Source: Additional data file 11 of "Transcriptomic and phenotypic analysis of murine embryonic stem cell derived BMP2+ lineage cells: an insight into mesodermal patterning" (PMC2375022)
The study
The authors made a mouse CGR8 embryonic stem (ES) cell line in which the BMP2 promoter drives both puromycin resistance and EGFP. They select BMP2-expressing (BMP2+) cells from differentiating embryoid bodies (EBs, cell aggregates) with puromycin, profile their transcripts and test which cell types they can form.

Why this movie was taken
It is part of the test of whether BMP2+ cells have heart-forming potential. Puromycin-selected cells from seven-day-old primary EBs were re-aggregated in hanging drops into secondary EBs, which were examined at about day 11 to 12; the exact day of this clip is not stated. This is live imaging without the green filter, so EGFP is not shown; the yellow tint is not a marker. Single panel, with several aggregates in view. The first and last frames show different views, so the field may change. No clock or scale bar is printed; frame interval and playback speed are not stated, and many frames are repeats.

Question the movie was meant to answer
How do secondary EBs made from BMP2+ cells behave over the clip, and which parts of each aggregate, if any, change?

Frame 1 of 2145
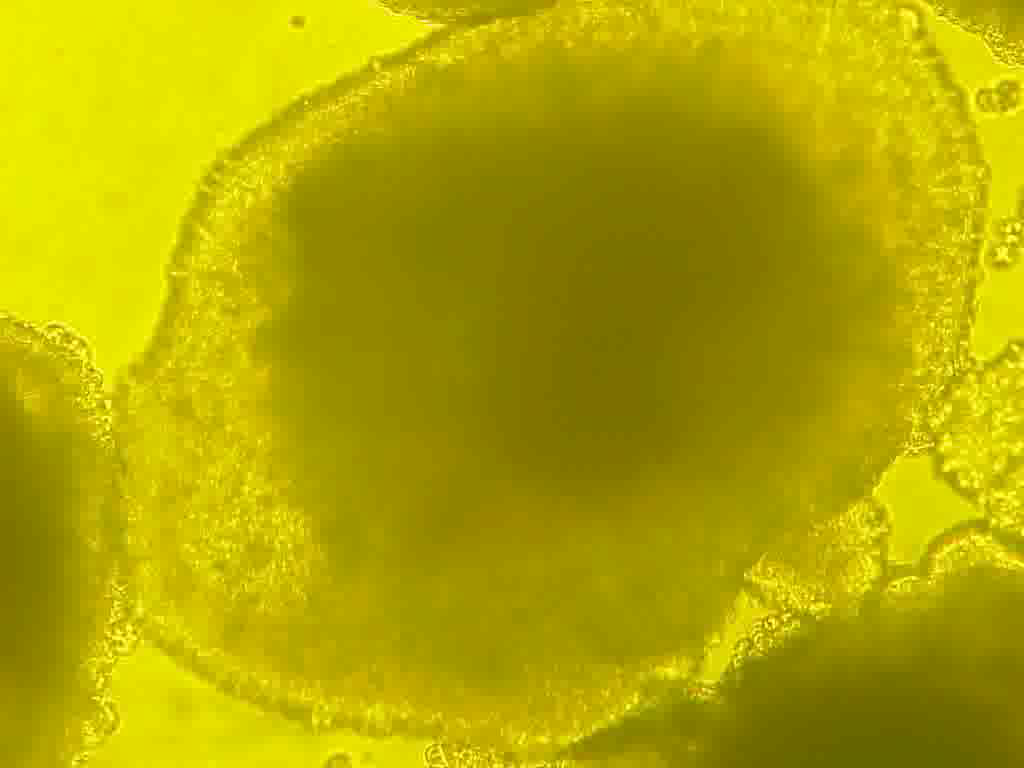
Puromycin-selected BMP2+ cells have re-formed tissue here: hanging-drop culture lets them adhere to one another, typically through cadherins, and sort into a secondary embryoid body. The central aggregate has a smooth, continuous rim of cells, probably an epithelium-like covering, around a translucent peripheral zone and a dense core. The core looks dark because thick tissue blocks the transmitted light, so darkness alone cannot distinguish packed living cells from dying ones. Neighbouring aggregates touch its flanks, and small rounded cells, loosely attached or shed, lie along the contacts.

BMP2 signalling is known from other work to promote cardiac specification of mesoderm, and the clip tests whether these cells can make working heart muscle. Cardiomyocytes in embryoid bodies fire spontaneously: pacemaker-like depolarisation opens calcium channels, calcium released from internal stores activates sarcomeres, and gap junctions spread the excitation, so a patch contracts together. A beating patch should therefore shorten and relax repeatedly, tugging on the passive tissue around it, whereas drift would carry the whole aggregate along.

A single still cannot show beating. For now the aggregates are cohesive with intact borders, but neither their cell types nor any contractile region can be identified without EGFP or a cardiac marker.

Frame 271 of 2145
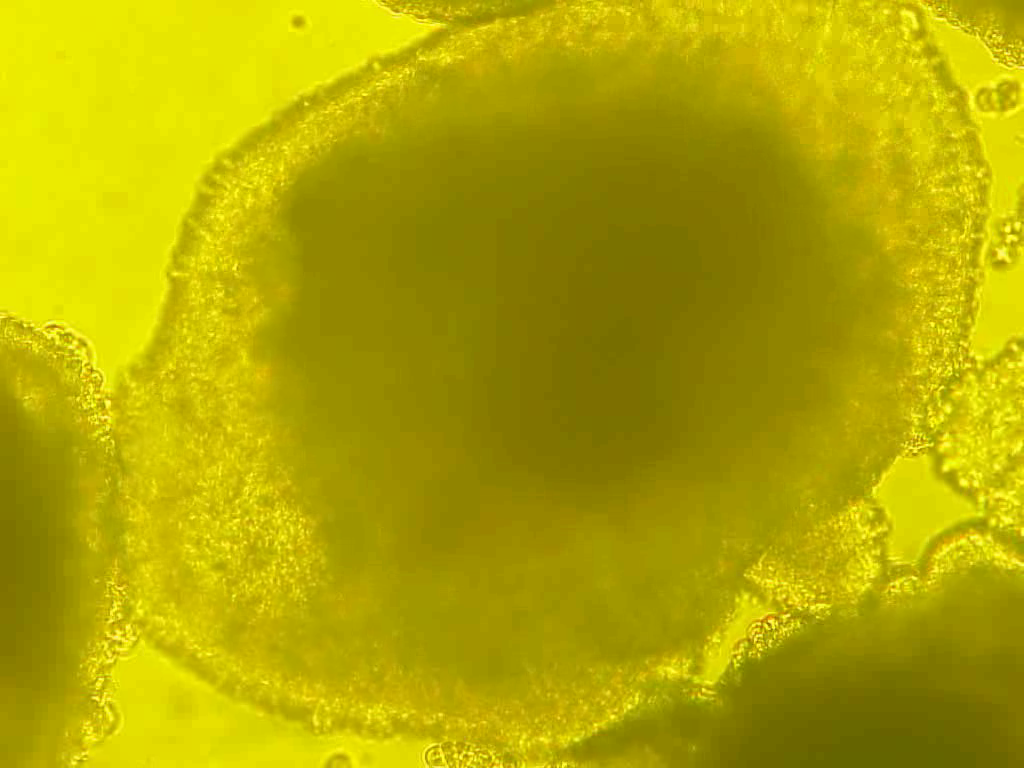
The central secondary embryoid body beats rhythmically through this interval. About every 19 to 20 frames, some 14 times, the flank beside the loose pair of rounded cells snaps inward toward the core and slightly along the rim, then recoils. The rim there moves by about 1% of the aggregate's width, and the translucent tissue just beneath it moves further, so the shortening muscle probably lies in or under that zone. Each pull peaks within a frame or two and is almost undone about six frames later, as expected if calcium release triggers sarcomere shortening and calcium reuptake lets the soft covering spring back.

The loose rounded cells outside stay nearly fixed, so this is tissue deforming rather than the stage shifting. Between beats the rim, core edge and contacts return to the same places, so views taken at rest look alike and the aggregate does not grow, spread or compact. The finer grain after the first frame reflects image compression clearing, not cells reorganising.

The regular, spontaneous rhythm and elastic recoil strongly suggest coupled cardiomyocytes, although no cardiac marker is shown here. The rate in real time cannot be given without a frame interval.

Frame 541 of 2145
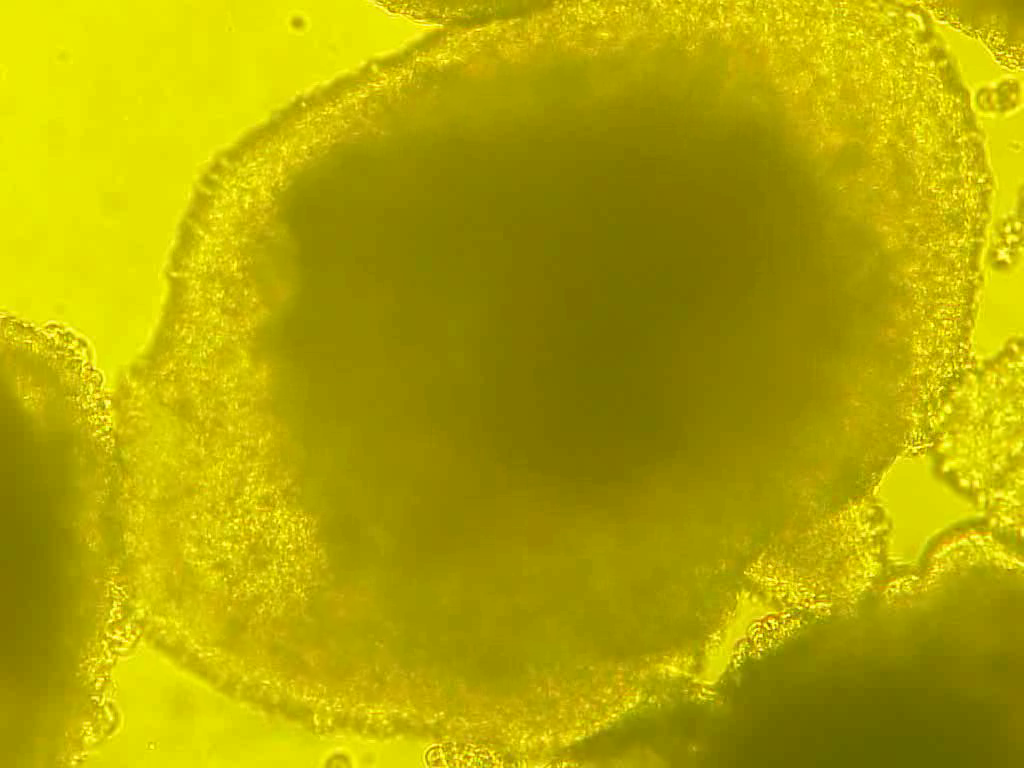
The beating involves the whole central embryoid body, in a fixed sequence. The rhythm continues unchanged, about 14 more twitches at 19.5-frame spacing. About four frames before each main pull, the flank facing the open medium on the opposite side draws inward by roughly 0.3% of the aggregate's width, and the flank beside the loose rounded cells is stretched slightly outward. That second flank then shortens much more strongly, while the lower rim is pushed outward, probably because tissue of nearly constant volume must bulge somewhere. Frame 451 falls at a twitch peak; frame 541 falls between main pulls, just as the opposite flank begins to move.

Two patches keeping the same delay on every beat are unlikely to be independent pacemakers, which would drift apart. Excitation probably passes from one to the other, perhaps through gap junctions, although stretch of one patch by the other could also contribute. The neighbouring aggregates are tugged only slightly at each beat and the loose rounded cells outside hardly move, which argues against drift or refocusing.

The dense core transmits too little light to show whether muscle lies there too, and without a cardiac marker the cell type remains an inference, though a strong one.

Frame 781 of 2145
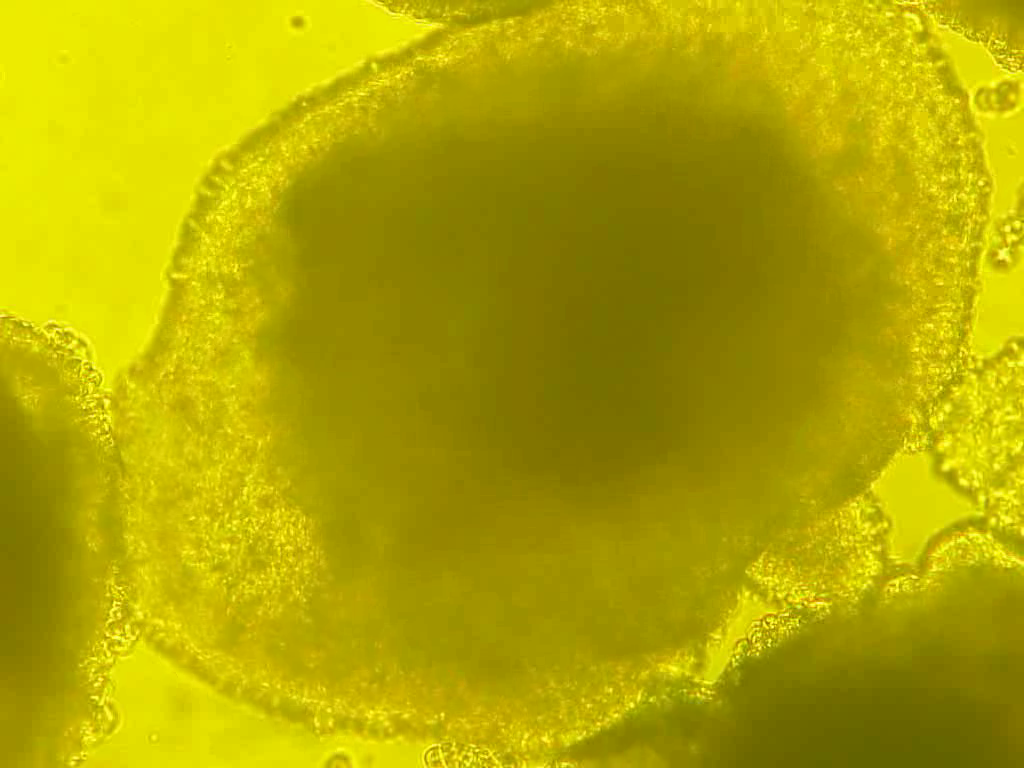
The central embryoid body keeps beating at the same pace, with about 12 more main twitches in this interval, each still 19 to 20 frames after the last. The flank beside the loose cells, the translucent tissue under it and the attached lobule are pulled and released each time, and by frame 781 the next pull is just starting there, which is why the grain blurs and the shaded edge of the deeper tissue stands out. The opposite and lower rims still take part in every beat, and the neighbours are tugged much less.

A rhythm this steady over roughly forty beats points to a stable pacemaking source and reliable spread of excitation, rather than irregular firing of separate cells. Calcium reuptake and elastic recoil appear complete before the next beat, because the tissue returns to nearly the same resting position each time and the aggregate's overall shape does not change.

Views that look alike fall at similar beat phases; they do not show a pause.

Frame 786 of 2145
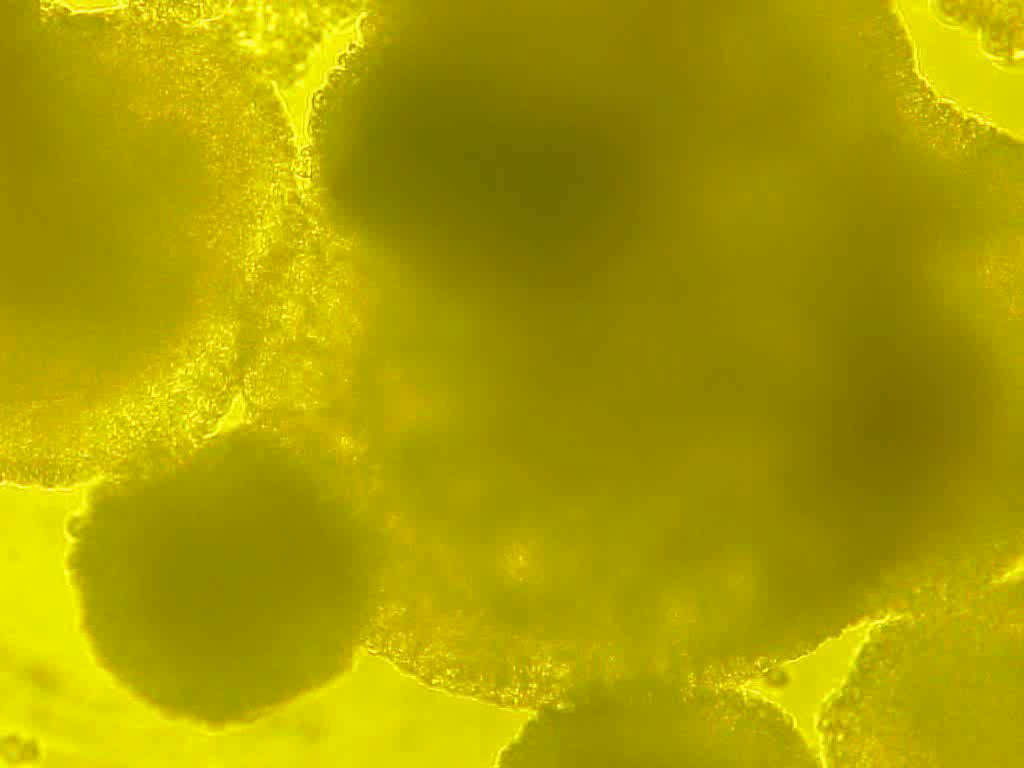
The clip now turns to a different group of secondary embryoid bodies: every outline is replaced between frames 781 and 783, far too abruptly for tissue rearrangement. No aggregate has grown, fused or contracted across this cut, and the first aggregate's beating can no longer be followed.

In this group, BMP2+ derived tissue is packed more tightly. A large body contains at least two separate dense regions and broadly abuts its neighbours, leaving only narrow wedges of medium between them. It may have formed by several aggregates adhering and merging, as embryoid bodies in contact often do, though overlap in depth could look similar. A smaller, rounded neighbour lacks the wide translucent zone, so its cells are probably more compact or differently organised.

If gap junctions bridge these contacts, one pacemaking patch could excite adjoining muscle; otherwise neighbours would only be tugged passively. No contraction can be judged here yet.

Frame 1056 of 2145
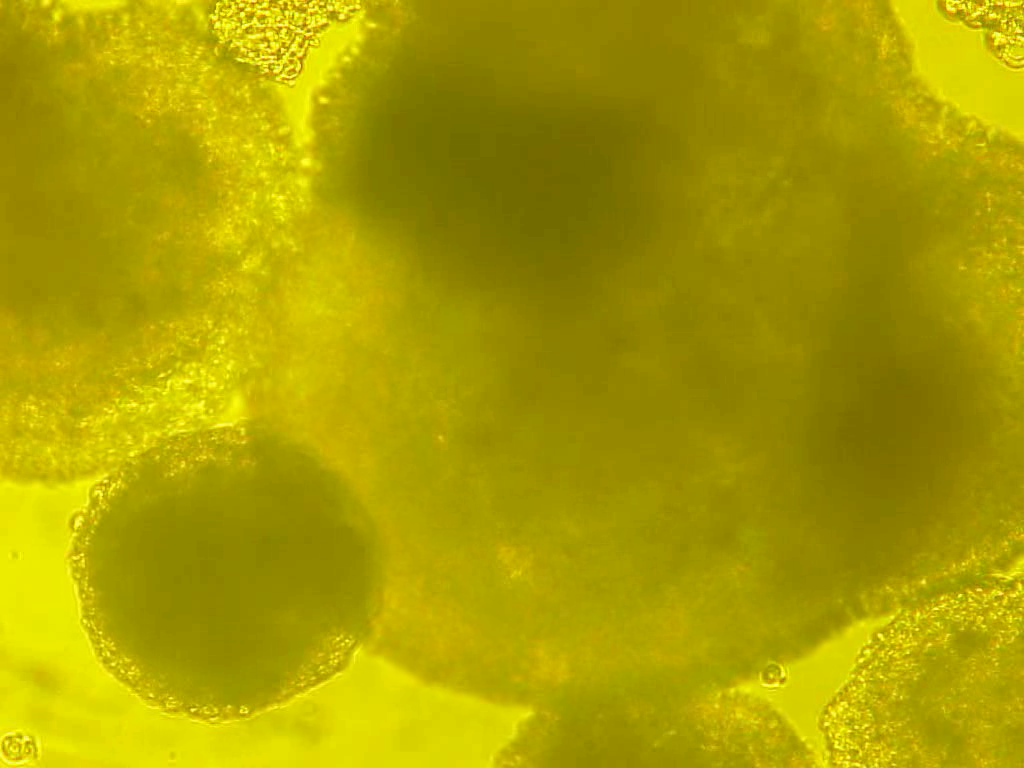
This group beats too. About every 22 frames, a dozen times in this interval, the flank of the large body beside the small aggregate jerks inward and the small aggregate is drawn toward it, by nearly 2% of the small one's diameter at its free side, and returns within about four frames. The large body's far side moves the opposite way in the same beat, so tissue converges on its interior, as active shortening would produce. The loose rounded cell on the dish stays put, which excludes a shaken stage. The small aggregate may simply be towed by the large body's muscle; its free rim moves slightly more than its contact side, so some shortening of its own is possible.

From about frame 921 the focal plane also shifts: rims of the smaller bodies sharpen while the large body's edge blurs. This change is slow and does not repeat, unlike the twitches. The new plane shows that a thin layer of distinct, rounded cells covers part of the small aggregate's dense core, so it has a narrow peripheral zone, perhaps an epithelium-like covering of unknown identity. Its edge stays traceable at the contact, so the two bodies are probably pressed together rather than merged, yet they are mechanically linked. No growth or fusion is visible.

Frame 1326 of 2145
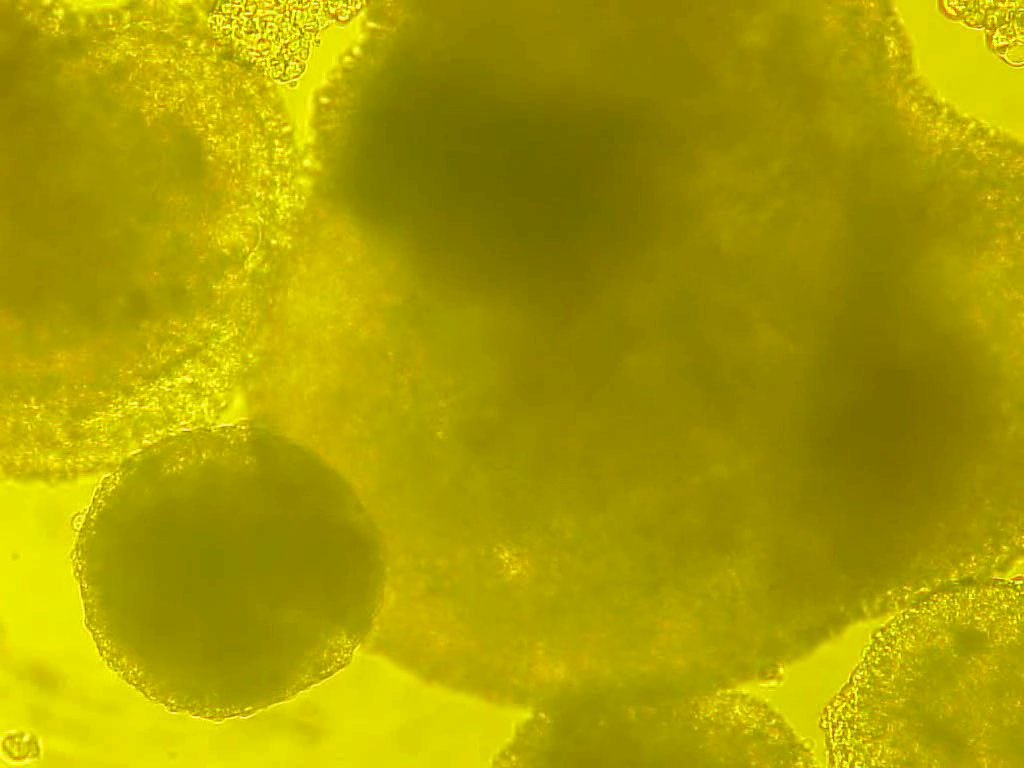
The group keeps beating, about once every 23 frames and roughly a dozen times in this interval. In each beat the large body's two sides move toward one another, the small aggregate is pulled toward it and released, and the larger neighbour and the bodies along the lower edge shift slightly at the same moment. Because all these movements share one rhythm, one contracting region probably tugs the rest through their contacts; electrically coupled muscle on both sides of a contact would look similar. In other work, separate cardiomyocyte clusters brought into contact adopt a common beat (PMC8178324).

Focus changes lie on top of this: a brief blur around frames 1065 to 1095 that reverses, then a lasting shift between about 1205 and 1236, which explains the sharper rims better than cells rearranging. In the new plane the small aggregate's boundary is crisp even where it meets the large body, and its larger neighbour's granular peripheral zone keeps a traceable border. Cells therefore probably hold together within each aggregate more than they mix across contacts, even while force crosses them. Fusion could still be starting at unseen depths.

A fine curved line in the neighbour's peripheral zone could be a fold or cell-layer edge. Positions at rest are unchanged and no growth is visible.

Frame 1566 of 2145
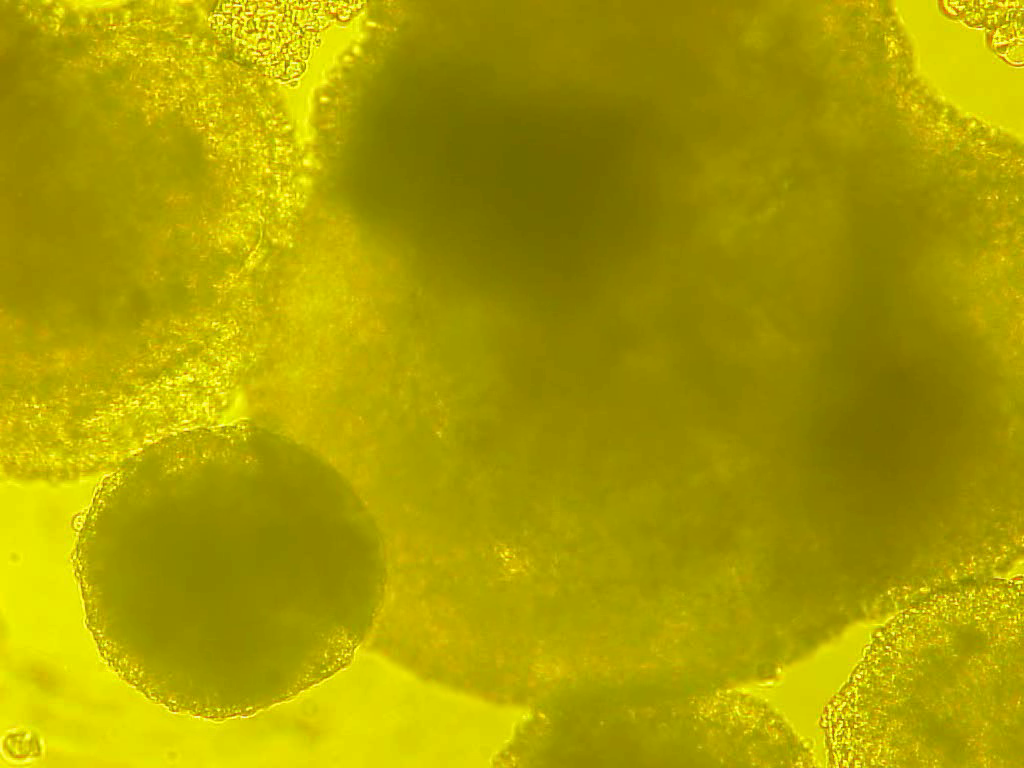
The secondary embryoid bodies in this group go on beating, and with focus now nearly steady the twitches cannot be blamed on refocusing. About nine occur in this interval. The small aggregate and the adjoining flank of the large body jerk toward the large body's interior and spring back, and the large body's far side moves inward in the same beat, recovering somewhat more slowly. Between beats every rim, contact and medium-filled gap returns to its place, so views at rest look unchanged, and no aggregate grows, spreads or fuses.

The beats are now about 25 frames apart, against about 22 when this group first appeared, so the pacemaking cells are probably slowing gradually. Cooling under the microscope could do this by slowing the ion channels and calcium cycling that set the rhythm, but nothing here reports temperature, and a constant frame rate is assumed.

The fine curved line in the larger neighbour's peripheral zone persists in place, so it is probably a real fold or cell-layer edge. Its cell type remains unknown.

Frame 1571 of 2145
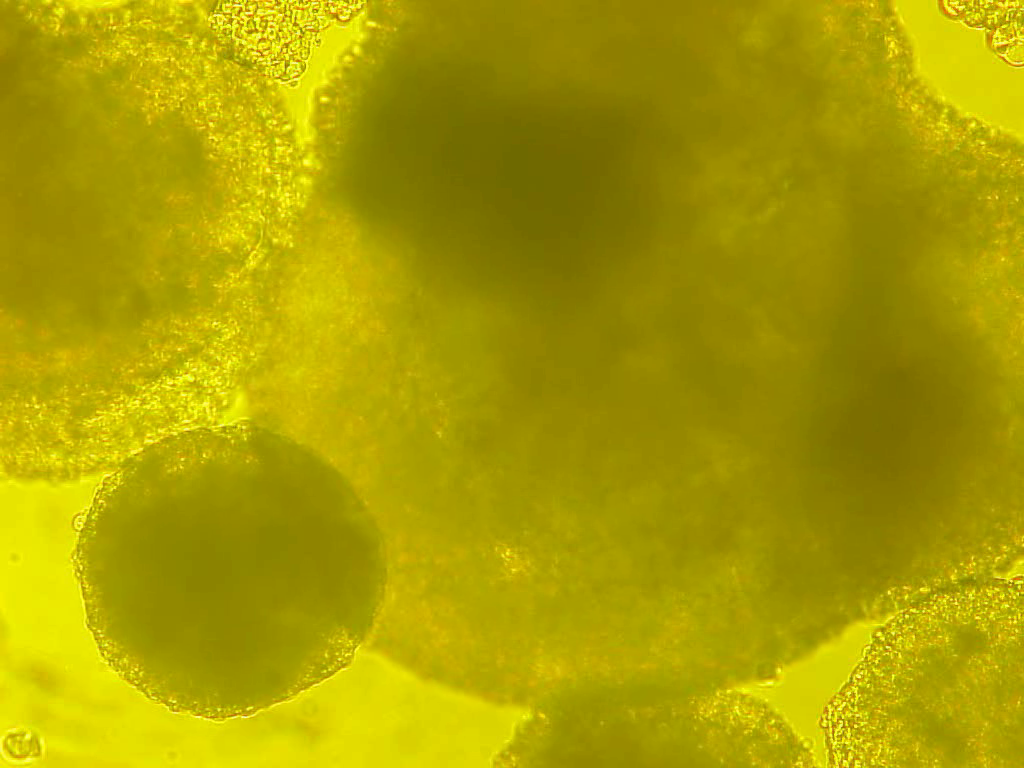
The secondary embryoid bodies did not visibly change over these few frames. The small aggregate keeps its rounded outline and its attached surface cell, and the medium-filled gap where it meets its two larger neighbours neither narrows nor widens.

The whole view dims slightly, but the cell-free medium darkens along with the tissue, so this is a change in illumination or an edited fade. It is not the dense cores thickening, compacting or dying.

The interval is too short to reveal growth or fusion. It is also far shorter than the roughly 25 frames between this group's beats, so the stillness here is ordinary rest between twitches and not a sign that the muscle has stopped.

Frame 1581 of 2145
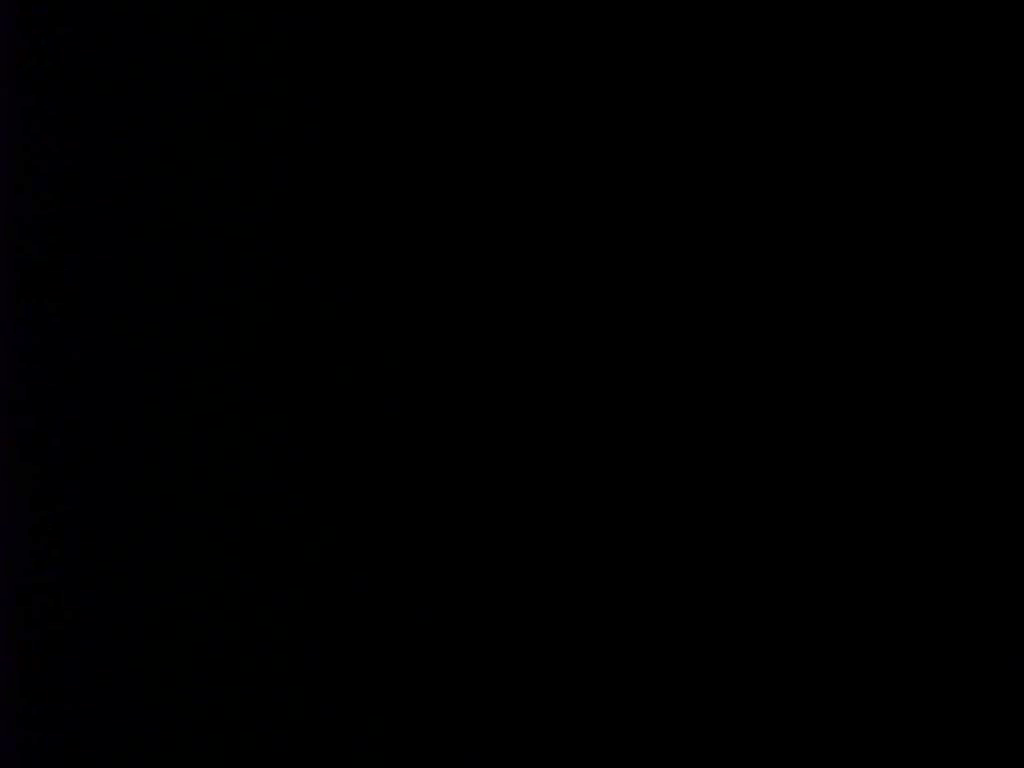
The secondary embryoid bodies cannot be seen in this interval: between frames 1571 and 1573 the tissue and the surrounding medium go black together, and they stay black through the current frame. Cells cannot disappear, die or thicken that fast while also darkening cell-free medium, so the transmitted light was probably shut off or blocked, or the clip was edited. This fits the earlier reading of the slight dimming as optical rather than biological.

The faint residual glow along one edge follows no aggregate rim, dense core or contact, so it is probably camera background and says nothing about BMP2 promoter activity. The background also states that EGFP is not shown.

The aggregates may have gone on beating as before, but nothing here records it. The dark stretch should not be counted as quiescence.

